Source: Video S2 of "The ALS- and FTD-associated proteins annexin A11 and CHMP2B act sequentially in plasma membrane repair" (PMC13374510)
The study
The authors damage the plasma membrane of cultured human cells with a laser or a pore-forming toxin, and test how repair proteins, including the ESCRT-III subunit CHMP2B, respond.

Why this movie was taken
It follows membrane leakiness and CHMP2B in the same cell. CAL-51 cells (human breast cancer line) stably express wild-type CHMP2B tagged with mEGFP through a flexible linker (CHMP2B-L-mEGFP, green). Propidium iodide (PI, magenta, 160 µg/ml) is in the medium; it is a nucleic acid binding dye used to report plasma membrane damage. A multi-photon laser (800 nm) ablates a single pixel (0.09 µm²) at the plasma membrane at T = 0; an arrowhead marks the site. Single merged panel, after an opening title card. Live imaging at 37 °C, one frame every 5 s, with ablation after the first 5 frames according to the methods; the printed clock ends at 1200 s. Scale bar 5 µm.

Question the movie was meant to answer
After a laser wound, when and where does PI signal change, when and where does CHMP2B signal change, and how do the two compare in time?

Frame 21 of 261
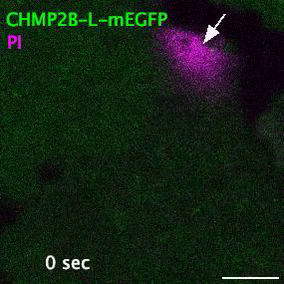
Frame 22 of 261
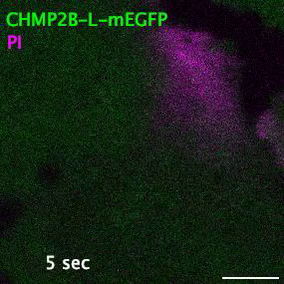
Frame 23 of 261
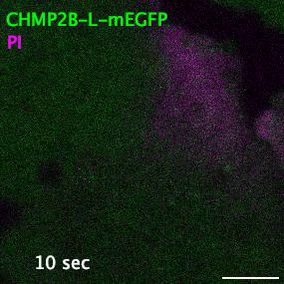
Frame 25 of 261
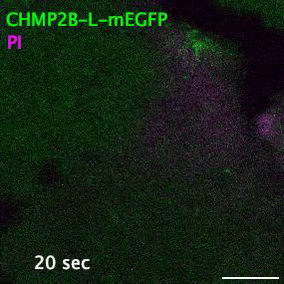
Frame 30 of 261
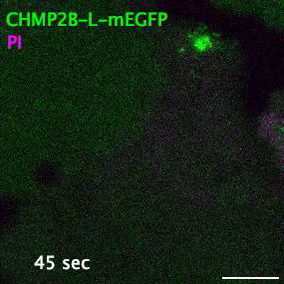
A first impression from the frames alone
PI clears from the wound margin as an inward-displaced pulse, and CHMP2B assembles in the PI-poor zone left behind. Seen: PI is brightest at the margin at 0 s, but by 10-20 s the cytoplasm next to the wound is dimmer than cytoplasm several µm deeper, and the CHMP2B focus forms in this cleared cap. Established: if a source closes and dye simply diffuses away from a sealed boundary in uniform cytoplasm, the maximum should stay at that boundary. Free dye is also abundant outside, so loss of free PI through the hole should not clear the margin. Inference: something beyond closure plus diffusion may act. Options are inward flow of RNA-bound dye, replacement of RNA-rich cytoplasm by a vesicle or organelle plug that CHMP2B then coats, cortical contraction, or loss of RNA through the hole. A thin or RNA-poor edge, or a focus change, could mimic it. The notes attribute the dimming to spread alone and do not test the displaced maximum.

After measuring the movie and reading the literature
Dye fades faster at wound than farther in
In one cell, for about half a minute after a laser wound, a strip one to two micrometres deep beside the hole held less stained material than the cytoplasm behind it, and this may be largely the cell edge changing shape as it heals.

What is missing comes first: one wound, one plane, no inert dye, no RNA or membrane marker beside PI. The cause cannot be settled with these files.

The first reader saw dye leave the wound margin sooner than the cytoplasm behind it. In Video S2 (1 of 1 wounds) that is real. The cap falls from 49 units at 5 s to 14 at 15 s, while cytoplasm 3-5 µm in goes from 72 to 35; the ratio drops to 0.42 and refills to about 0.8 by 60 s. Corrected for thickness, the maximum lies 2-3 µm in, not 5-10 µm. Following the moving edge, the outermost bin is 0.69 (0.63-0.82) at 10 s and 0.31 (0.21-0.37) at 15 s. GFP at the margin is unchanged at 5 s, and CHMP2B begins to rise there at 10-15 s.

The reader argued that a sealed cell should keep its maximum at the edge. In two dimensions that holds: closed diffusion predicts ratios of 1.15, 1.11 and 1.07, against 0.66, 0.57 and 0.58. A local loss fits the ratios, and inward flow fits the image best but over-clears by 20 s. All fits leave sizeable error and none includes z.

Several measurements go against a special zone. The edge pushes out by about 0.8 µm between 10 and 35 s, and the new rim stays dye-poor to 75 s. The annexin-depleted cell, unchanged with a fixed mask, also dips to 0.62 once its extending edge is followed. The left flank weakens too, to 0.66 with a wide interval at 20 s. In the S4 control, following the edge removes most of the displacement. Clear repeats are 0 of 2. One control cell in Fig. S4A looks set back from the edge at 5 s, by eye only.

I therefore favour changing edge shape with unseen z-gradients (about 40%, inferred). Replacement by annexin repair material is less likely than I first thought: EM plugs average 268 nm across and 199 nm deep. The 10 s dip, seen before much edge movement, is what shape explains least well.

The paper measures PI in one region drawn at T=0 and does not describe its spatial profile in the passages and figures I opened. Limited searches found no report of it; the nearest precedent I opened for new edge material is the AnxA6 cap study. The paper's conclusion, that dye entry abates before CHMP2B recruitment, is unaffected. Interest is low.

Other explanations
1. Edge cytoplasm replaced by RNA-poor repair material, annexin cap or protrusion (25%). For: the dip is strongest at the wound; in another cell ANXA11 fills a several-µm band by 5-20 s. Against: the paper's EM plugs average only 268 nm across and 199 nm deep (N=4) and the 2 min protrusion about 500 nm, far smaller than a 1-2 µm zone; GFP is not excluded at 5 s; no clip images PI and annexin together; the knockdown cell shows a rim dip too.

2. Local loss of dye-bound RNA through the hole, or locally lower PI brightness (calcium, salt, RNA damage) (18%). For: a sink within 2.2 µm gives cap/mid 0.63, 0.59, 0.56 and error 0.137 against 0.170 for a closed cell. Against: total PI already falls after 5 s; the sink is descriptive, and its residual error is large.

3. Inward flow or cortical contraction (12%). For: lowest error, 0.119, at 0.2 µm/s, and close at 10 s (0.60 against 0.66). Against: it over-clears to 0.37 at 20 s against 0.58; the margin moves outward; the paper saw no actin relocalisation and no effect of actin disruption.

4. Vesicle or lysosome plug (5%). Against: GFP unchanged at 5 s; no lysosome relocalisation in the paper.

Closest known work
Nearest opened: PMC13374510 (source, opened by passages and figures). Same movie, PI burst, annexin plug, later CHMP2B. Left as new: only the spatial PI profile in one cell.

PMC7409186 (AnxA6 cap in myotubes, opened by passages): sarcolemma extension and a dense lipid plug at a laser wound, which is the nearest precedent for new edge material forming there. Differs: FM1-43 summed over the cell.

PMC5964096 (Dictyostelium laserporation, opened by passages): PI entry used to time pore closing. Differs: no displaced maximum in the passages read.

PMC6491720 (annexin A7 and ESCRT-III, opened by passages): ANXA7 and ALG-2 recruitment, FM1-43 kinetics. Differs: no PI gradient.

PMC10686833 (stress granule plug, abstract only): RNA-containing condensates at damaged endolysosomes, which would if anything predict RNA-rich plugs.

PMC13762749 (ESCRT-III in C. elegans wounds, abstract only): no dye gradient in the abstract.

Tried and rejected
- 5-10 µm displacement: cut to about 2-3 µm after thickness correction.
- Colour compression: unlikely, since PI recovers in the fixed mask while GFP is 5.9x.
- Static edge thickness alone: insufficient in S2.
- Closed-boundary 2D diffusion with uniform, GFP-volume or late-PI weighting: fails. Best models still leave 0.12-0.14 normalised squared error, so they rank rather than prove.
- My earlier reading that the knockdown cell never clears its margin: withdrawn. It holds only for the fixed mask; with the moving margin the outer bin dips to 0.62 at 45 s.
- My earlier preference for repair material replacing cytoplasm: lowered, because the EM plug is far too small.
- The left flank as a clean negative: weakened by the moving margin.
- Annexin requirement: untestable here, n=1 each and continued leak.
- A check gave nothing (rerun as); the cut search in a check was too sensitive.

